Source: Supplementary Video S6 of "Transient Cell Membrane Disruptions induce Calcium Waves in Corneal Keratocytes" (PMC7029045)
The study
The authors use a multiphoton laser to make a small, transient tear in the plasma membrane of a single corneal stromal cell (keratocyte), in human or mouse cultures and in human corneal tissue, and record calcium under different media and drugs.

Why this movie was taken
It is the calcium-containing control for the mouse cultures, to be compared with calcium-free medium alone or with drugs acting on calcium stores. Primary mouse (C57BL/6) corneal stromal cells, passage 3–6, in K-SFM medium plus 1 mM calcium, are loaded with the calcium dye Cal-520-AM (green, brighter when calcium rises). The red circle marks the laser target on the source cell; the targeted region is given as 9 µm across. One 820 nm pulse at full power is used; the paper does not say at which frame it falls. Single panel, 20x objective, 1 scan per second, 50 scans (about 50 s). No clock or scale bar.

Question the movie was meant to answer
With calcium in the medium, does the calcium signal change in the targeted cell or in other cells of the field after the laser pulse, and if so where, when and for how long?

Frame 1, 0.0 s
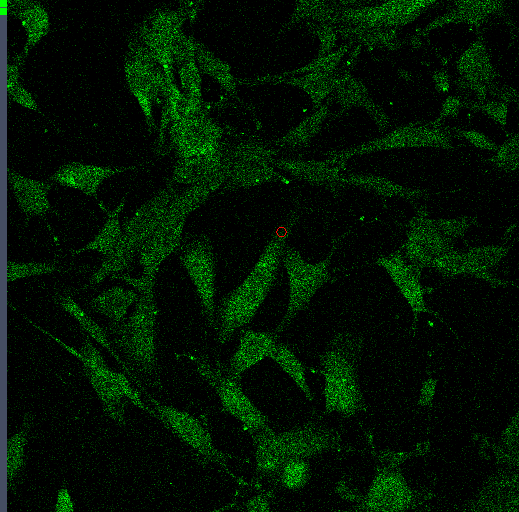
These mouse corneal stromal cells are at rest, holding cytosolic calcium far below the 1 mM in the medium. Resting cells generally keep that gradient, roughly ten-thousand-fold, with plasma-membrane pumps and exchangers, while SERCA loads the endoplasmic reticulum. Cal-520 is correspondingly dim and fairly even in nearly every cell, and the targeted cell is no brighter than its neighbours, so nothing suggests that the membrane has been torn yet. The few brighter, rounded cells are probably thicker or carry more dye, since a single-wavelength dye cannot separate these from higher calcium; the small bright specks are probably debris or dye trapped in organelles.

The cells are spindle-shaped or branched, and many touch or overlap through thin processes, as keratocytes do in the stroma, where gap junctions link them. The laser target lies at the tapered tip of one spindle cell, close to a branched neighbour, so the wound should open in a thin process, away from the cell body.

A tear there would let calcium run down its gradient, triggering membrane resealing and perhaps store release. Other cells could respond through gap junctions, or to ATP or other factors leaking from the wound; the order and distance of their responses would help tell these routes apart.

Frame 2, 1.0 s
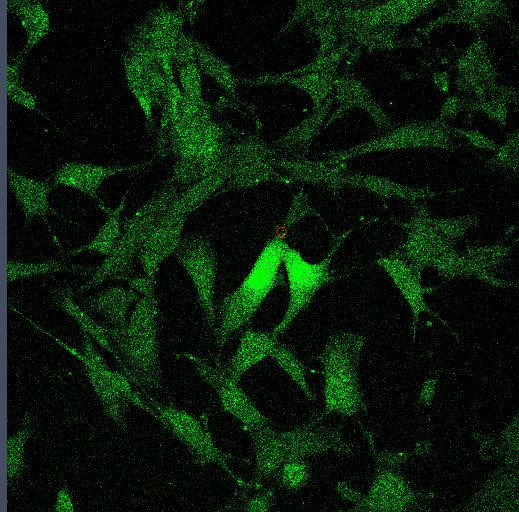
The targeted keratocyte has now been wounded, and calcium is spreading from the injured end toward its cell body. Cal-520 is very bright in the half nearest the target and falls to near rest at the far end, as expected if calcium enters through a tear, although the hole itself is not visible. If the circle is 9 µm wide, the bright zone reaches roughly 55 µm within one scan. That is fast for buffered diffusion alone, so store release probably amplifies the influx.

The branched neighbour has risen within the same scan, also brightest toward the wound. It may have been torn too, or calcium or IP3 may have crossed gap junctions, or ATP may have reached its receptors; one scan per second cannot order these. No other cell shows a comparable rise. The rest of the culture does brighten slightly in this one step, by about a third within 85 µm and under a tenth beyond 200 µm. That is too far too soon for diffusing ATP, so it may be a change in imaging, though a small real rise is possible.

A faint forked process now lights up beyond the target, reaching toward the crowded group across the cell-free gap. The laser therefore probably hit a narrow neck rather than the cell's very tip.

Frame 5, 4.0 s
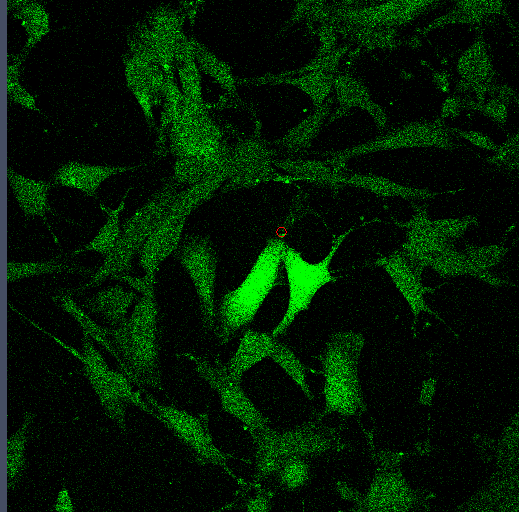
The calcium rise is invading the rest of the targeted keratocyte. The bright Cal-520 front moves step by step from mid-body almost to the far end, roughly 30 µm in 3 s if the circle is 9 µm wide. That 8–9 µm/s is far slower than the initial spread but within the range known for store-driven calcium waves, so ER release probably relays it, although continued influx with diffusion could contribute.

The branched neighbour also fills, brightening through its body, side arm and lower tail. It therefore has its own sustained rise, but the route of entry is still unresolved. The cells meeting the lower ends of this pair stay near rest, so contact or proximity has not yet been enough to pass the signal on.

The forked process beyond the target loses about half of its rise, and the neck at the wound dims too, while the cell bodies brighten. Calcium may be falling there because the thin stump has sealed off, or dye may be leaving through the tear; the brightness does not fall below its first-scan level, so dye loss is not shown. Nothing yet shows clearance in the cell body.

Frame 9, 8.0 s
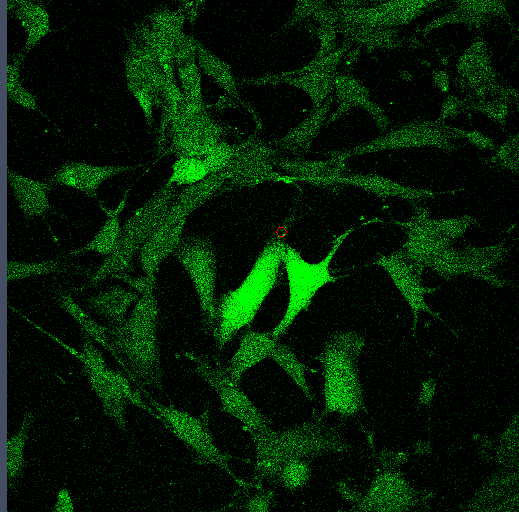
The calcium response has now jumped to a third keratocyte, in the crowded group across the cell-free gap. Its Cal-520 signal begins to lift at about 4–5 s in the arm nearer the wound, fills the compact body by 6 s and stays high there. That body lies roughly 90 µm from the target if the circle is 9 µm wide, while closer cells, including the spindle cell beside the wounded one, stay near rest. That skipping argues against a simple cell-by-cell relay. ATP leaking from the wound could diffuse this far in several seconds and trigger IP3-driven release in cells with more receptors.

A thin process along the margin of the crowded group, where the wounded cell's forked process ends, also brightens from about 3–5 s. A junctional route through thin processes therefore remains possible, although no lit path joins this margin to the third cell. A spontaneous transient cannot yet be excluded.

In the targeted cell, high calcium reaches the far end by about 6 s, while the wound-side neck is dimmer than the body. That could mean resealing with local clearance, dye loss or simply a thinner neck. The targeted cell and branched neighbour remain high overall, near the display limit, so a modest decline could be hidden.

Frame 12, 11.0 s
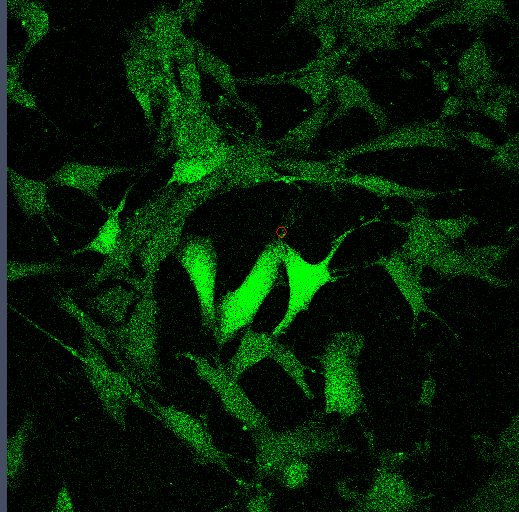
The calcium response is recruiting more keratocytes, late and unevenly. The spindle cell beside the wounded one starts to rise at about 8–9 s and is bright along most of its length by 11 s, so it was delayed rather than unresponsive. Its tail, beside the wounded cell's far end, leads the rest by about one scan. A small branched cell about 150 µm from the target rises almost together with it, its upper processes slightly ahead of its lower end, while many nearer cells stay near rest. At 10–11 s the tapered end of another spindle cell, just beyond the far ends of the wounded and adjacent cells, begins to brighten.

This clustering after the wound makes a spontaneous transient less likely for the third keratocyte. Entry at the tail would suit a junctional signal passed where the two cells meet. Diffusing ATP also fits the timing, with receptor sensitivity setting each cell's delay, and would better explain the silent nearer cells.

The third keratocyte has slipped only slightly from its peak, so clearance there has barely begun. The targeted cell dims toward the wound while its far half stays high, perhaps from early clearance or dye loss, and its branched neighbour stays high.

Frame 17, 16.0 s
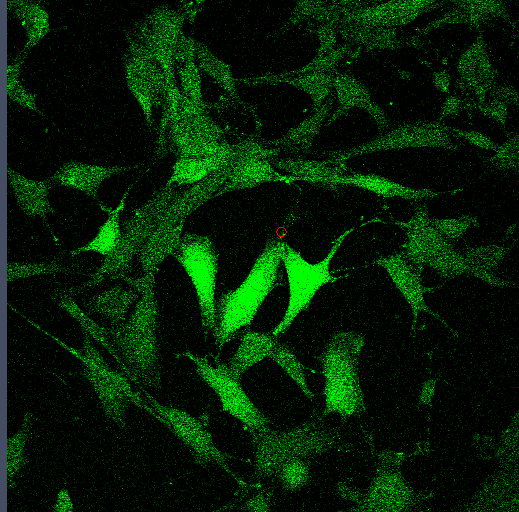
The calcium response is still recruiting keratocytes, now as waves that cross single cells. The late spindle cell, whose tapered end lies close to the far ends of the wounded and adjacent cells, lit from that end at about 10 s, and the front has passed mid-body by 16 s. An elongated cell across the gap fills in the same way, from the thin process on its wound side toward its far end, and more than doubles its Cal-520 signal. Both fronts move at roughly 10 µm/s if the circle is 9 µm wide, close to the pace in the targeted cell, so regenerative store release probably carries them. Another cell beside the third keratocyte also more than doubles, and a broad cell beyond the branched neighbour climbs slowly without a front.

Each front enters on the side facing the wound or earlier responders, which either junctional relay or spreading ATP would predict. The arched cell, close to both the pair and the late spindle cell, stays near rest, so proximity or contact is not sufficient.

In the targeted cell, the wound-side half keeps dimming while the far half stays bright, reversing the initial gradient. This suggests influx has slowed, perhaps through resealing, although dye loss remains possible. The third keratocyte has lost only about a fifth of its rise, so its response is prolonged.

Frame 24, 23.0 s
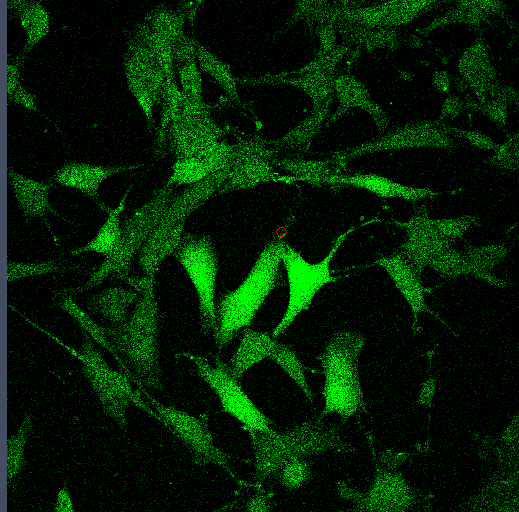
The calcium response is shifting from recruitment to recovery, with no strong new responder appearing. The wave in the late spindle cell completes its run: its lower half peaks at about 20–23 s while its tapered end, first to rise, is already fading. The elongated cell across the gap levels off about threefold above its early signal, and the cell beside the third keratocyte peaks near 18 s and then declines. The arched cell remains near rest, so recovery is as staggered as recruitment was.

The targeted keratocyte now dims gradually in its far half as well as toward the wound. That fits resealing followed by clearance through SERCA and plasma-membrane pumps, because a persistent hole facing 1 mM calcium should keep the signal high unless dye is escaping. The adjacent spindle cell, presumably untorn, also fades, so dye loss is not needed to explain such a decline. Resting cells hold their Cal-520 signal, so bleaching is probably minor.

The small branched cell has lost about a third of its rise since about 13 s, consistent with store release being cleared. The branched neighbour remains near the display limit, so it may have continuing influx, perhaps through its own tear, or slower clearance.

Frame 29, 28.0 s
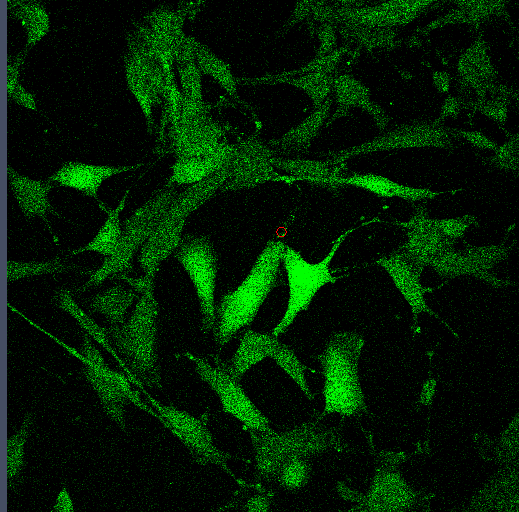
The calcium response is still recruiting a distant keratocyte while most earlier responders recover, so the shift to recovery noted at 23 s was incomplete. A cell beyond the small branched one, about 180 µm from the target if the circle is 9 µm wide, brightens from about 22–23 s, first on the side facing the crowded group, fills to its far end by about 26 s and stays high through 28 s. Diffusing ATP could plausibly take this long to travel that far. A signal passed from the crowded group or from the small branched cell is also possible, because thin processes run toward both, but it would have been delayed by some 15 s. A long thin process at the edge of the culture also brightens modestly, perhaps another weak response.

The small branched cell has lost a little over half of its rise, and the adjacent and late spindle cells fade along most of their length, as expected if SERCA and plasma-membrane pumps are outpacing calcium release. The targeted keratocyte declines only slowly, and its branched neighbour remains the brightest cell, still consistent with continuing influx or slower clearance.

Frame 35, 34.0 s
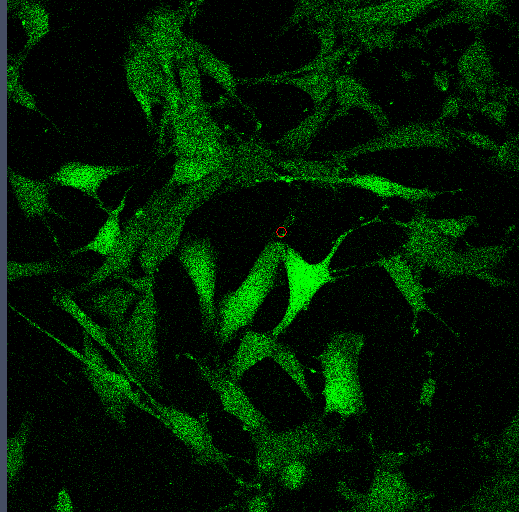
The small branched keratocyte is mounting a second calcium rise while most other responders keep recovering. Its Cal-520 signal had lost only a little over half of the first rise when it turned at about 28–29 s, and it is clearly higher by 33–34 s, about 20 s after the first rise began. A repeat on an incompletely recovered cell suggests that its stores have partly refilled and are releasing again, as in IP3-driven oscillations. Lingering ATP could sustain these, but a signal passed back from the distant cell beyond it is also possible, since that cell has stayed bright from its own rise. A thin spindle cell near the culture's edge also brightens weakly from about 30 s, so a little recruitment continues.

The late spindle cell loses much of its signal, first in its upper half, and the adjacent spindle cell and third keratocyte also fade, consistent with continued calcium clearance. The targeted cell now dims along its length but remains above its resting level, so its recovery is slow and incomplete. Its branched neighbour is still brightest, with no clear recovery in its body, so persistent influx or impaired clearance remains plausible there.

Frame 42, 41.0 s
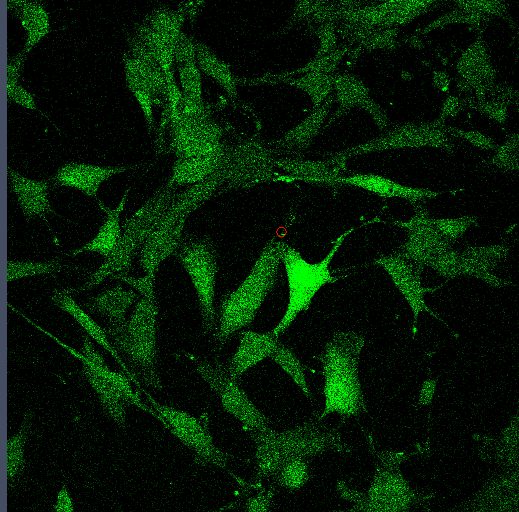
The calcium response is now mostly in recovery, with no clear new responder. The targeted keratocyte dims steadily along its whole length, and its wound-side half approaches the level of resting cells. No fresh rise starts from the injured end, which supports a resealed membrane with SERCA and plasma-membrane pumps clearing the remaining calcium, although some lost dye could exaggerate the fall.

The small branched keratocyte's second rise fades from about 38 s, so it was another transient, as expected if its stores release briefly and are then pumped full again. The distant cell beyond it declines gradually over the same seconds, ending a response of about 15 s. If ATP drives these responses, its breakdown and dilution or receptor desensitization may be letting them end. The late and adjacent spindle cells also continue to fade.

The branched neighbour remains the exception: its body is still near the display limit some 40 s after its rise, so a persistent leak or impaired clearance looks more likely than a brief store release.

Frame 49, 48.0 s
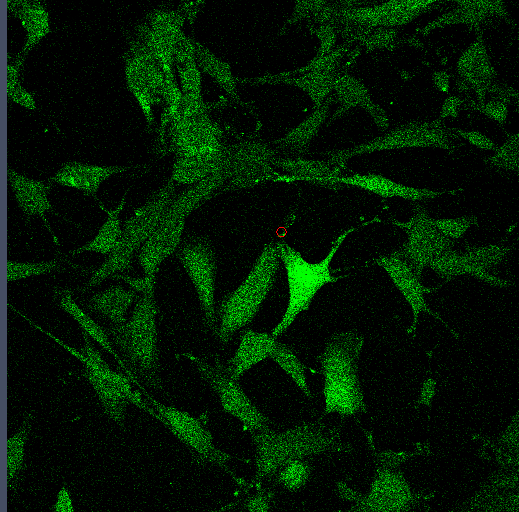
The keratocytes continue to clear calcium, and the branched neighbour has now begun to recover too. Its body loses some Cal-520 signal, and the zone near the display limit shrinks toward the thick centre, while its arm and lower tail dim. I called a persistent leak or impaired clearance more likely at 41 s; this decline weakens the case for an unrelieved leak and suggests a large calcium load being removed slowly, perhaps after its own tear resealed.

The targeted keratocyte dims only slightly further and shows no new rise at its injured end, so it is probably approaching a low, resealed state, though dye loss prevents reading its exact calcium level. The small branched cell settles back without a third rise, and the distant cell beyond it also fades. The elongated cell across the gap has started to decline but has lost only about a third of its rise, so prolonged signalling is not confined to the cells beside the wound. With no clear new responder, the spreading signal has probably dissipated or fallen below threshold, but the branched neighbour is still elevated about 47 s after its rise.

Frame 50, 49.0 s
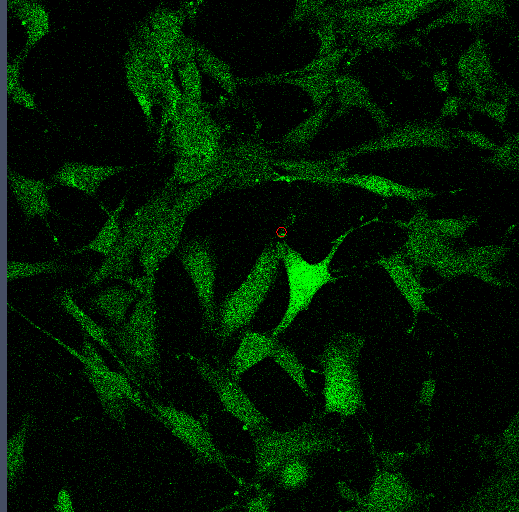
The keratocytes do not visibly change over this last second: no cell starts a new rise, and differences between the two scans are within their flicker. The targeted cell holds a low Cal-520 signal, close to that of its resting neighbours, with no renewed influx from the injured end. That fits a resealed membrane with pumps near balance, though dye loss could hide some remaining calcium.

The branched neighbour is still clearly elevated about 48 s after its rise, as is the elongated cell across the gap, so their recovery extends beyond the recording. The neighbour's early onset beside the target and slow clearance would suit a tear of its own, but prolonged store release or store-operated entry could do the same, as the elongated cell presumably shows without a tear.

With calcium in the medium, then, the wound was followed by a rise within one scan in this pair, then staggered, mostly transient responses in scattered cells starting at about 4–30 s. Skipped cells favour diffusing ATP, whereas waves entering cells near earlier responders are also what junctional relay would give. This control cannot separate the two, or influx from store release.

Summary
A keratocyte keeps cytosolic calcium low, so a tear can admit calcium and trigger store release. Between 0 and 1 s, Cal-520 brightens from the injured end of the targeted cell and in its branched neighbour; the rise crosses the targeted cell at 8–9 µm/s and reaches its far end by about 6 s. Scattered cells then respond: one across the gap at 4–6 s, the adjacent spindle cell and a small branched cell at 8–11 s, a late spindle cell at 10–17 s, an elongated cell across the gap at 11–17 s, and a cell about 180 µm away at 22–26 s. Several fill as waves of roughly 10 µm/s from the end facing earlier responders, while the arched cell beside them stays near rest. Diffusing ATP and junctional relay may both contribute; in astrocytes, junctions carry the near response and ATP the far, patchy one [PMC5640625]. Most responders fade over roughly 10–30 s, probably through SERCA and membrane pumps. The small branched cell rises again from about 29 s. By 49 s the targeted cell is near rest, consistent with resealing, while its branched neighbour and the elongated cell remain raised.

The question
Yes: calcium signal rises in the targeted cell and in other cells. The movie clearly shows where and when, but only partly how long. The 0 and 1 s frames bracket the first rise, in the targeted cell and branched neighbour; the 8, 11, 16 and 28 s frames show later responders. The targeted cell dims first at its wound side, falls to half in mid-body at about 35 s and nears rest by 41–49 s, although dye loss could exaggerate this. The branched neighbour outlasts the recording, and signal near the display limit hides its peak. In the paper's calcium-free mouse movie the targeted cell also rises within one scan but falls to half by about 7 s, and a few other cells still respond. Stores alone can therefore probably start the signal, while external calcium may prolong it; that is one field each. The pulse frame is unreported and only one scan precedes the rise. The whole field also steps up slightly at 1 s, possibly an imaging change, so small early rises in other cells cannot be judged.

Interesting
First, the branched neighbour rises within the first scan and stays high at 49 s. It may have been torn too, or have prolonged store-operated entry. The observation is secure, the cause uncertain. Propidium iodide in the medium during wounding would test for a tear; blocking Orai channels would test the alternative.

Second, responders skip closer cells such as the arched one, yet waves enter the adjacent and late spindle cells near the wounded cell's far end. This suggests a mixture of junctional relay and uneven sensitivity to ATP, moderately likely. Gap-junction blockers should remove the ordered entry near contacts, and apyrase or P2 receptor blockers the distant responses; uniform ATP applied afterwards would show whether silent cells can respond.

Third, the small branched cell rises at 8–11 s and again from about 29 s, after the distant cell beyond it responds at 22–26 s. It could be an IP3-driven oscillation or a signal returning from that cell. The second rise is clear, but the cell had only half recovered and is one case. Longer recordings with unwounded controls, IP3 receptor block, or ablation of the distant cell would help distinguish these.

